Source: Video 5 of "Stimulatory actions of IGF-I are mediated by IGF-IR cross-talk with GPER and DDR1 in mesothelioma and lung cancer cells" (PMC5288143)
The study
The authors treat cultured IST-MES1 human malignant mesothelioma cells and A549 lung cancer cells with IGF-I or collagen I, and block DDR1 with an inhibitor or silence IGF-IR or GPER, to test how these receptors affect gene expression and cell movement.

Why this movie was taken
It is one of a set (Videos 1-6) of IST-MES1 cells filmed under vehicle, IGF-I or collagen I, with or without the DDR1 inhibitor. No caption is available and the frames carry no treatment label, so which condition this is remains unknown. Transmitted-light greyscale imaging of unstained cells; no fluorescent marker. A red oval is drawn on the image; the paper does not explain it. Methods state one image every 10 min for 8 h, shown at 10 frames per second; the file repeats frames and no clock is printed. Scale bar 200 µm.

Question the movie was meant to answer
Do the cells, particularly those in the oval, move or change position relative to one another over the recording, and how?

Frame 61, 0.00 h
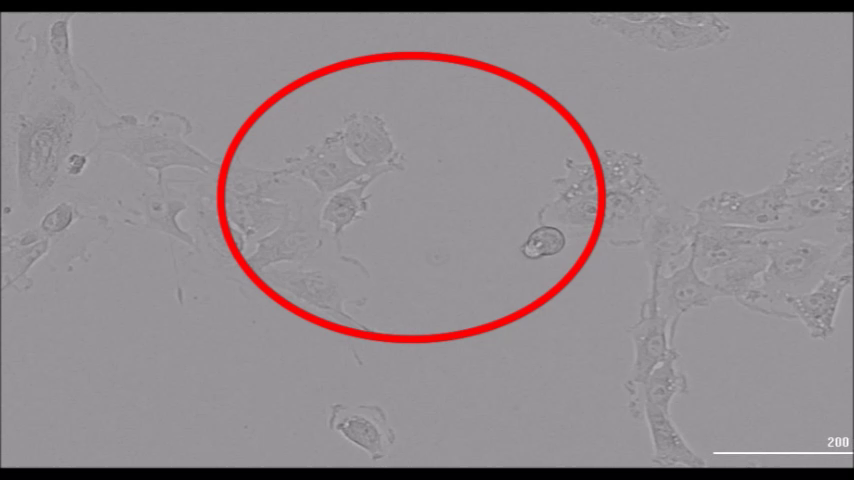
These are malignant mesothelioma cells (IST-MES1) crawling on a culture surface at low density in the presence of IGF-I, the treatment named on the movie's opening title. Such cells generally move by pushing actin-rich lamellipodia forward, gripping the substrate through integrins and pulling in the rear with myosin. IGF-I acts through IGF-IR; in breast cancer cells IGF-IR binds the collagen receptor DDR1, and silencing DDR1 reduces IGF-I-driven migration [PMC4599258]. The study asks whether the two cooperate here too. This movie alone shows how the cells move, not which receptor drives it.

At the start, most cells are well spread and attached, so thin that little more than nuclei, nucleoli and cell edges give contrast. They sit in loose patches and chains, touching neighbours without forming a closed sheet. Within the oval, two groups face each other across roughly 90 to 120 µm of bare substrate, which gives them room to migrate. Several cells at the group margins have ragged, ruffle-like edges, and others have thin tails, suggesting motility, though one frame cannot show direction. Bright vesicles crowd some cells in the right-hand group, possibly vacuoles or lipid droplets. Beside that group, one rounded, refractile cell is weakly attached: it could be entering mitosis, dying or not yet spread, and later frames should help decide.

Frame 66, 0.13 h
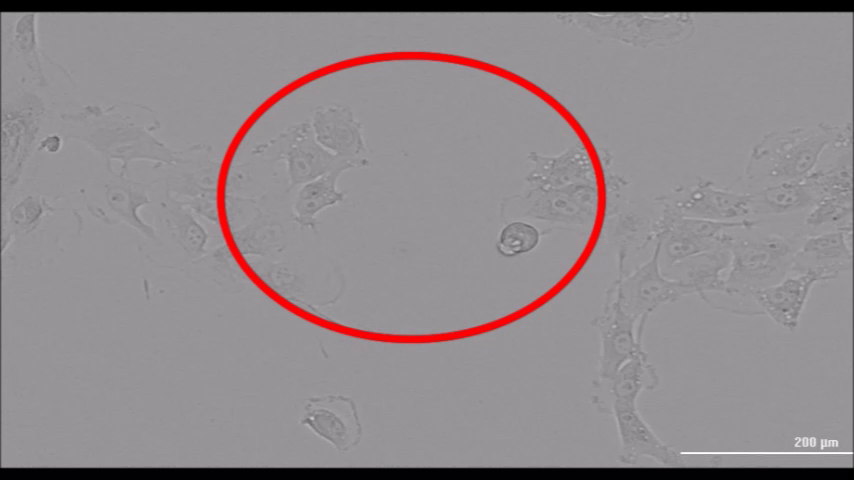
The cells are remodelling their edges faster than they are moving their bodies. Most of the apparent leftward movement is a shift of the whole image, because debris and scale bar slide with the cells beneath a fixed oval. Once that is discounted, the facing groups stay about as far apart as before.

At the margins, the lowest cell of the left group now shows a broad, smooth-edged lamella facing the gap, probably thin membrane pushed out by actin polymerization. Its neighbour has lost most of a long, thin process. To the right, ruffles along the chain and vesicles in several cells have rearranged, and the triangular cell has narrowed at its free tip. Such local extension and withdrawal can occur without travel while adhesions still hold the body.

The refractile cell looks rounder but has neither divided nor spread, so its fate stays open.

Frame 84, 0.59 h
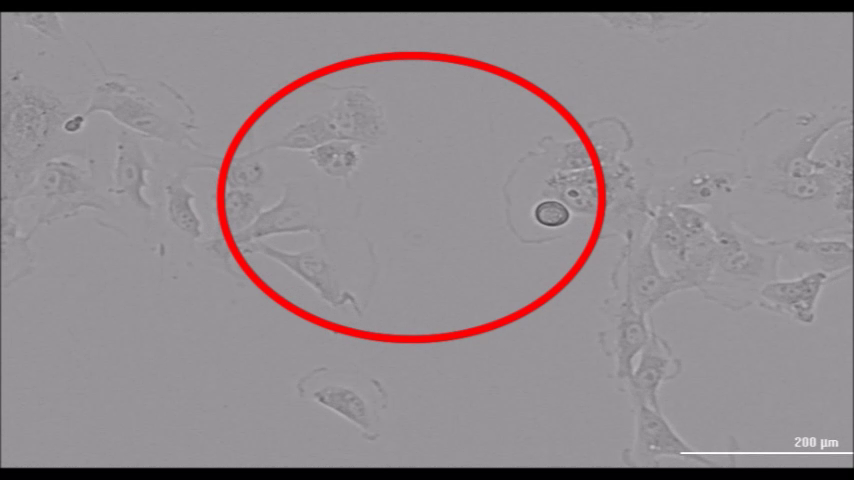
The mesothelioma cells are switching from ragged, ruffled edges to broad, smooth lamellae, which suggests more sustained actin-driven protrusion. After discounting the drift of the whole field, both sides advance into the bare gap mainly with thin membrane: the right-hand group spreads a wide fan around the refractile cell, and the lower-left cells push their lamella further forward. The lone cell below also builds a crescent-shaped front. Nuclei travel less. Recovery from handling or a response to IGF-I could both explain such a widespread change, and a focus shift may exaggerate it; this movie does not show the cells before IGF-I.

Retraction accompanies this. The lowest cell of the upper-left trio draws its body up against its neighbours and compacts, probably by actomyosin contraction, and in the right-hand patch a long process is withdrawn as its cell shortens.

The refractile cell loses its bright side bulge, becomes smooth and somewhat smaller, and moves closer to the right-hand group. It shows no chromosome plate or cleavage, so mitosis and death remain possible.

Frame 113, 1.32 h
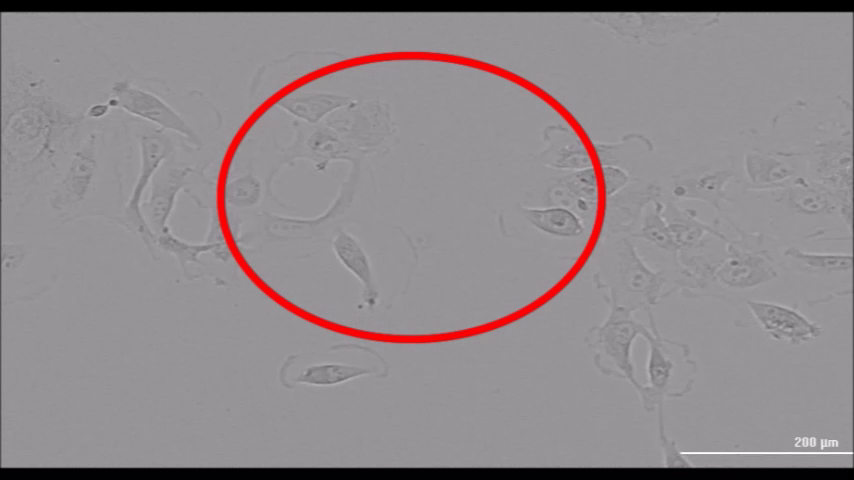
The mesothelioma cells are now moving their bodies as well as their edges, and their groups are loosening. The lowest cell of the left group frees itself from its neighbour, contracts into a spindle and shifts into the bare gap with a wide, thin lamella ahead. Above it, another cell stretches into a curved arm that meets the upper trio around a cell-free space. The lone cell below turns, its crescent front turns with it, and its body follows about 30 µm toward the gap once field drift is removed, so protrusion and body movement are coupled in this cell. On the right, an opening grows between two chain cells and the triangular cell becomes a separate spindle. Actomyosin contraction and adhesion release probably drive these separations.

The refractile cell lengthens, flattens and develops pointed ends, with a nucleus now visible, so it is attaching and spreading. This argues against death, and no division is seen.

The changes are staggered rather than one synchronized burst: the spindle detaches first, by about 0.87 h, whereas the curved arm closes its loop only over the last images.

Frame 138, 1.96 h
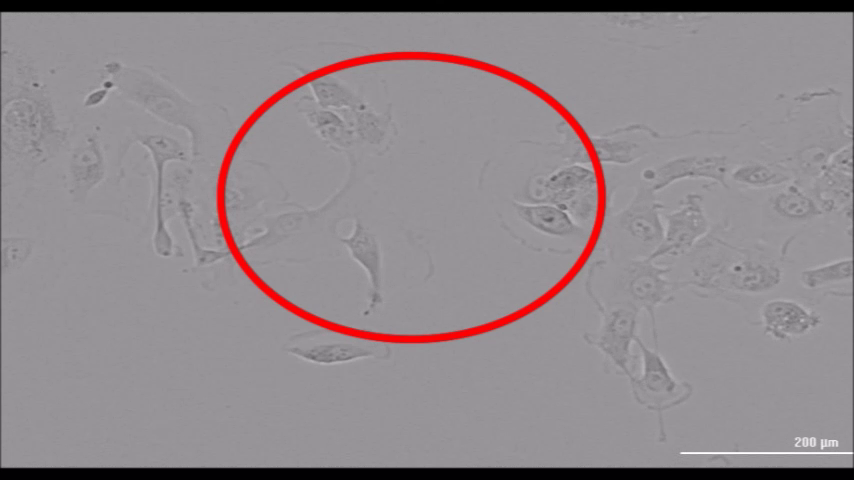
The mesothelioma cells are now mostly contracting and reshaping, with little net crossing of the gap. In the upper-left trio the bodies draw into a tight cluster, while the curved arm joining them to the cell below thins to a strand. Farther left, one of two adjoining cells becomes a dumbbell with a long, thin stalk, probably because actomyosin pulls while both ends stay anchored. The spindle in the gap broadens at its upper end but keeps its tapered tail; the lone cell below loses most of its crescent front.

On the right, the formerly refractile cell extends its thin fan farther into the gap while its vesicle-rich neighbour compacts against it. In the patch behind, two cells part along a widening cleft. The lower cell broadens a lamella outward, trailing a fine thread to a cell above, probably a retraction fibre. Late on, the vesicle-filled spindle rounds up with a knobbly edge; stress, early death or simple detachment are possible, and no mitotic figure is visible.

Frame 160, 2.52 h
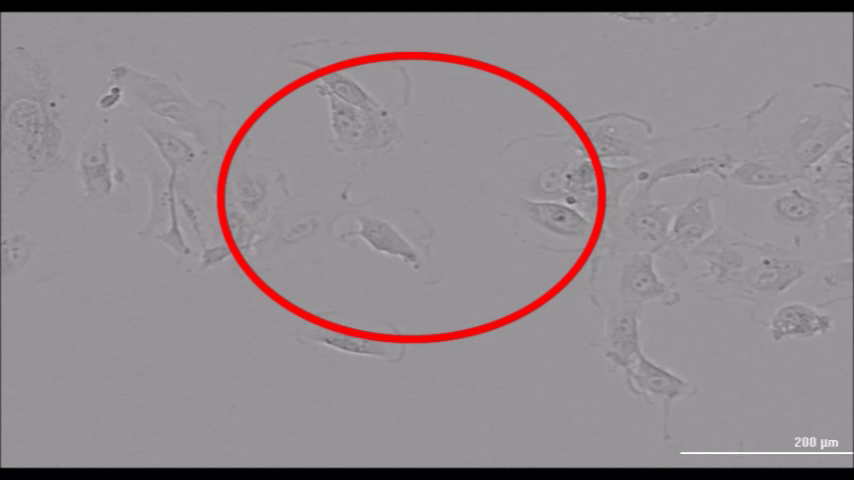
The mesothelioma cells are breaking older links and reorienting, and the gap gains mostly thin membrane. The strand joining the upper-left trio to the cell below persists until late, then disappears, leaving a speck midway. The lower cell is left flat with a distinct nucleus, so tension probably detached or snapped the strand.

The spindle in the gap swings its tapered end toward the right-hand group, then shortens and spreads a thin lamella on that side. Local adhesion release with new actin-driven protrusion would explain this turn. The lone cell below replaces its lost crescent with a lamella facing the gap, a sign that its front is not fixed. The trio also extends fresh thin membrane, and the dumbbell's lower end flattens.

On the right, the vesicle-rich cell compacts further as a paler neighbour becomes visible, while the cell above fans outward. In the lower pair, the thread to the cell above disappears. The knobbly cell stays in place, elongating slightly without dividing, which makes simple detachment less likely.

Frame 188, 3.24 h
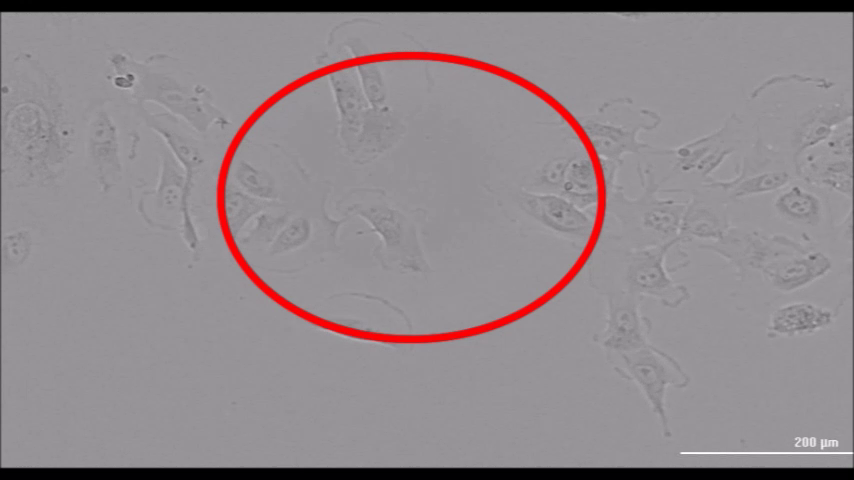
The mesothelioma cells are flattening and rebuilding contacts on the left side of the gap, while the two sides draw scarcely closer. The spindle in the gap thins and broadens toward the substrate, extending a curved arm from its upper end toward the left group. Its left edge is drawn into a smooth arc with a short thread, suggesting actomyosin tension between adhesion sites. The arm grows from the region of the leftover speck, so that earlier break was probably incomplete or has been re-bridged.

In the upper trio, the visible bodies lengthen side by side and move away from the gap, but their shared thin membrane stays spread into it, so protrusion and body movement are uncoupled. The left group's bodies become more distinct as a lower process withdraws. The lone cell below enlarges its gap-facing lamella.

Behind the right-hand group, the long chain cell quickly shortens, reorients and fans out, opening space beside its neighbour. The knobbly cell still neither respreads nor divides.

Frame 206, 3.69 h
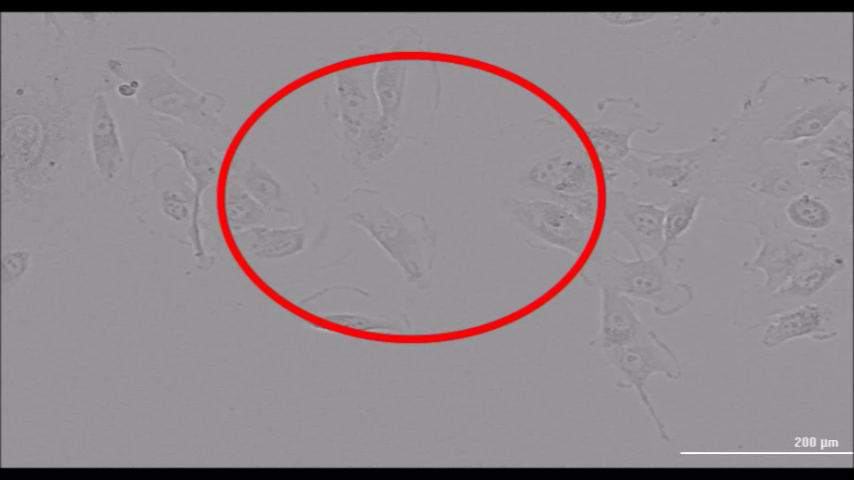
The gap cell is giving up its bridge to the left group and turning its protrusion toward the right. Its curved arm thins, breaks into faint fragments and is essentially gone by the end, while the cell's left edge straightens from an arc to a taut line and a thin lamella forms on the opposite flank. Adhesion release on the left, with actin-driven protrusion on the right, probably explains this; the re-bridging I proposed earlier did not last.

In the upper trio, the shared membrane narrows and roughens as two bodies separate, so contraction now outweighs protrusion there. The left group's lowest cell broadens, then tapers toward the gap. The lone cell below brings its nucleus closer behind a smaller, shifted front. The right-hand cells flatten slightly at the gap.

Farther right, one cell compacts into a smooth oval with no mitotic figure visible. The knobbly cell smooths and regains thin edges, favouring temporary detachment or stress over death. The gap stays open.

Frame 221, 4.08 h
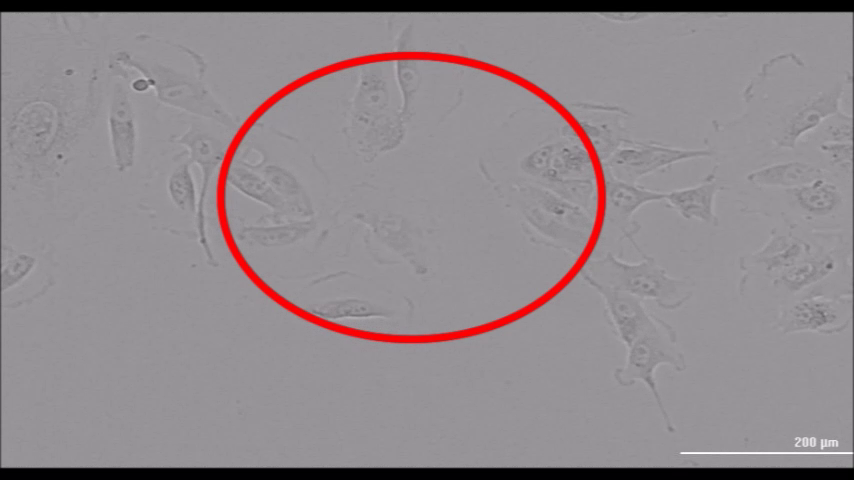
The mesothelioma cells are now coming apart behind the right-hand group. Two adjoining cells first keep a broad, bright border, then rapidly pinch it to a point and draw it into a strand as the outer cell spreads a wide front away from its partner. Opposing traction, with actomyosin contraction against a remaining adhesion, probably explains this; both have interphase nuclei beforehand, so cytokinesis is unlikely. The cell above also changes from ragged to a taut, pointed spindle.

Around the gap, the left group's bodies elongate and pack side by side, with small openings between them. The gap cell flattens until its outline is faint and loses its right-hand lamella, so its turn did not become travel. The right-hand group extends a thin arc of membrane inward, and the lone cell's body moves slightly gapward behind a shrinking front. The gap remains open.

The compact oval cell flattens with nucleoli visible, arguing against mitosis, and the knobbly cell keeps respreading, supporting recovery.

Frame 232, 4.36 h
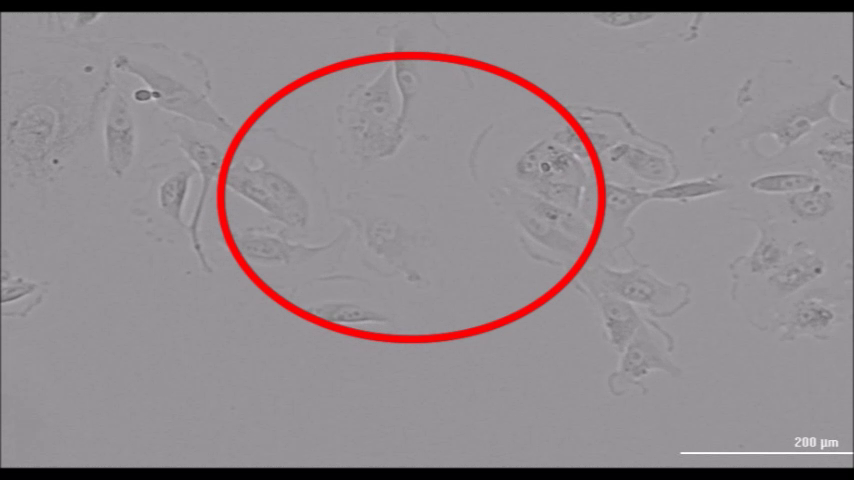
The mesothelioma cells are withdrawing their long processes, so contraction dominates on the outer side of the right-hand group. The outer chain cell undoes its recent spreading: its wide front narrows, then collapses into a thick spindle still joined to its partner. The cell above loses its pointed tail and becomes an oval with a smooth thin rim, and the lowest cell of the neighbouring trio loses its long tail and shortens. Weakening adhesions under actomyosin tension would explain all three; because the last two changes fall within one abrupt image step, their true speed is unknown. The oval cell farther right narrows again, still without signs of mitosis.

In the gap, the left group's lowest cell sends a thin, curved arm toward the faint gap cell and reaches its edge, though its own body does not advance. This may be a renewed contact, but overlap cannot be excluded. The right-hand group keeps its thin arc of membrane in the gap, while bright seams appear between its bodies, probably lifted or tensed borders. The gap remains open.

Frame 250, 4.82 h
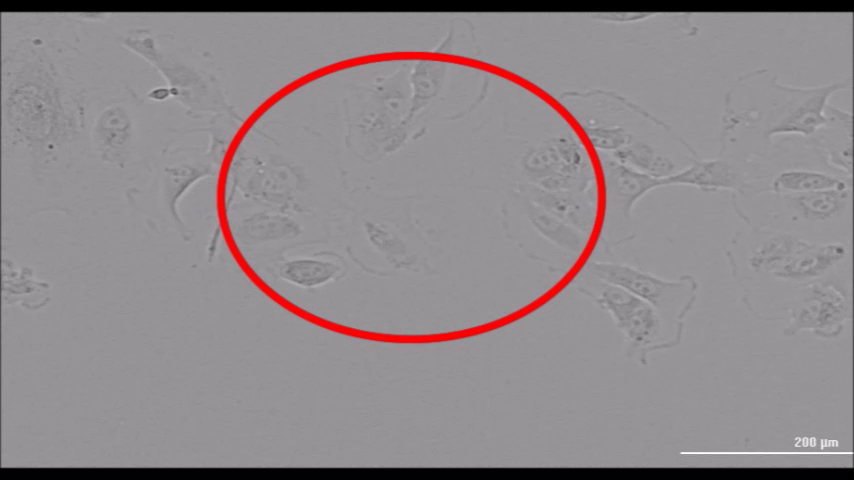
The lone cell below the gap now translocates its whole body beside the left group, faster than at any earlier time. Its low, flat spindle lasts until about 4.54 h; it then pulls up into a blunt, compact body, rounds into a smooth oval with a distinct nucleus and settles next to the left group's lowest cell. After drift is removed it covers close to 40 µm over four successive images, compared with about 70 µm in all the time before, when it crept upward behind its crescent front. Rear adhesions releasing under actomyosin tension would explain this switch from gliding to contraction-led movement.

Contact between the left group and gap cell proves brief: the curved arm is lost early, and the gap cell later compacts with thin membrane on both flanks. The upper-trio bodies lengthen side by side.

Outside the oval, the collapsed outer chain cell fans out again while keeping a narrow neck to its partner, so its retraction was reversible. In the trio below, the lowest cell extends a tapered tail, then draws up against its neighbours, and the outer lamella becomes nearly continuous. The right group's thin arc fades. The gap stays open, with about 100 µm between the nearest nuclei of the upper trio and the right-hand group.

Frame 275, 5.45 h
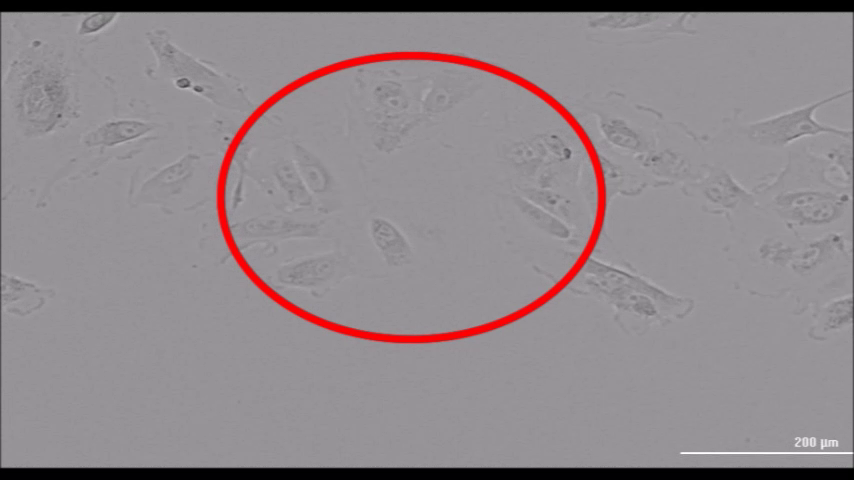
The mesothelioma cells are relaxing taut edges and re-elongating, and the upper side of the gap is closing by real cell movement. The upper trio's front cell advances and the nearest right-hand nuclei come toward it, shortening the nucleus-to-nucleus distance from about 100 to 75 µm; because this is a distance between cells, field drift cannot produce it. The former lone cell keeps its new place beside the left group and flattens again soon after arriving, so it has re-anchored. Above it, two cells draw out side by side while a third stretches along the group's lower margin. The gap cell instead loses its flanking membrane and compacts into a spindle, probably because contraction outweighs protrusion. The gap stays open.

Left of the oval, a crescent-shaped cell gradually loses its tense, concave edge and becomes a flat spindle; its rounder neighbour also elongates, suggesting polarization. A smooth sphere present at only one time point is probably a floating cell, not a division.

On the right, the outer chain cell's narrow neck fades as the cell compacts, then regains a ragged margin. The trio below loses much of its outer lamella and aligns into a narrow strip. Several changes sharpen at the last image step, so their speed is uncertain.

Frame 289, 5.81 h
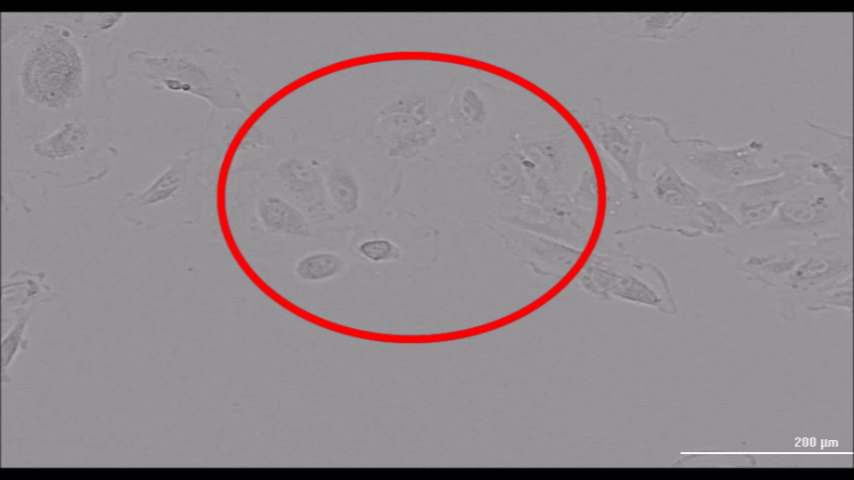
The upper trio's front cell is crossing the gap while other cells in the oval contract. It moves apart from its two partners toward the right-hand group, and the nearest nuclei close from about 75 to 55 µm, so this is travel and not only protrusion. Meanwhile the gap cell swings crosswise, then shrinks into a small, bright-rimmed body, with a faint curved lamella left toward the right-hand group. Strong actomyosin contraction over a still-anchored membrane probably explains this; early mitotic rounding is possible, but no chromosome plate is visible. The former lone cell also compacts into a smooth oval, and the left group's lowest spindle shortens and rounds.

Outside, the forked cell above the chain first draws into a taut spindle, shortens as its rear tail thins, then flattens with a ragged margin. A chain cell meanwhile extends a thin arm toward the right-hand group, and neighbouring bodies become almost contiguous, suggesting renewed contacts. The large cell below them tapers and spreads a thin lamella. The lower part of the gap remains open.

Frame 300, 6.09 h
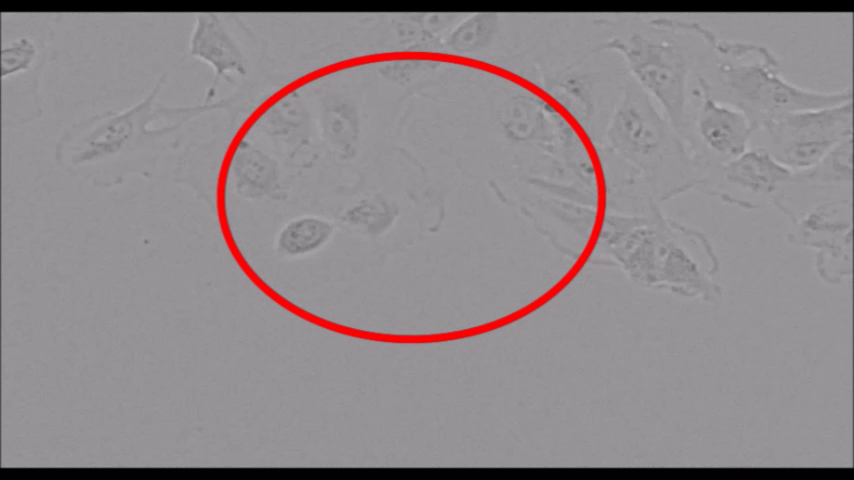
The mesothelioma cells are relaxing inside the oval while the chain outside it draws into more distinct bodies. The gap cell progressively loses its bright rim and flattens into a broad, granular body, with its curved lamella toward the right-hand group still in place. Its compaction was therefore reversible contraction over anchored membrane, which argues against the mitotic rounding I left open. The former lone cell stays a smooth oval beside it, and the upper trio's separated cell closes up on its partners.

In the chain, one ragged cell rounds up and meets its neighbour at a bright, taut border, probably under actomyosin tension. Its thin arm toward the right-hand group breaks into faint fragments, so that contact did not last. The large cell below broadens behind a rounder lamella.

Left of the oval, a thin process thickens, forks, then becomes a dense body with a narrow tail, probably by contraction, while the spindle below elongates.

The final view is magnified, so the apparent spreading apart is not migration; the gap remains open.

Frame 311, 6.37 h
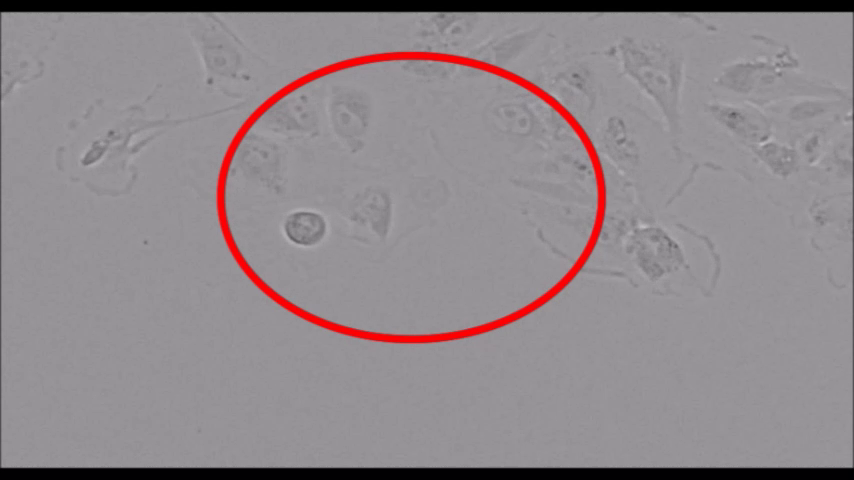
The former lone cell is rounding up: over the last steps its smooth oval body becomes nearly circular with a strong bright halo, beside neighbours that stay flat. In other cultured cells, mitotic rounding combines adhesion loss with cortical actomyosin tension and rising internal pressure. Here no chromosome plate or cleavage is clear, so mitotic entry, transient contraction with partial detachment, and early death are all possible.

The gap cell instead stays attached and tapers into a triangle with a pointed tail, while the curved lamella between it and the right-hand group sharpens, then becomes very faint at the end. A faint round body, possibly the nucleus of another very flat cell, lies just behind this lamella, so which cell owns it is uncertain. The gap remains open.

Elsewhere, bodies contract inside membrane that stays spread. Behind the right-hand group, the elongated trio draws into a dense mass, leaving its outer lamella as a thin rim. Left of the oval, the spindle's body similarly shrinks within a broad, ragged lamella. Anchored edges under actomyosin pull would explain both.

The forked cell sharpens a long tail, and the chain's rounded cells elongate along their shared border, which shortens.

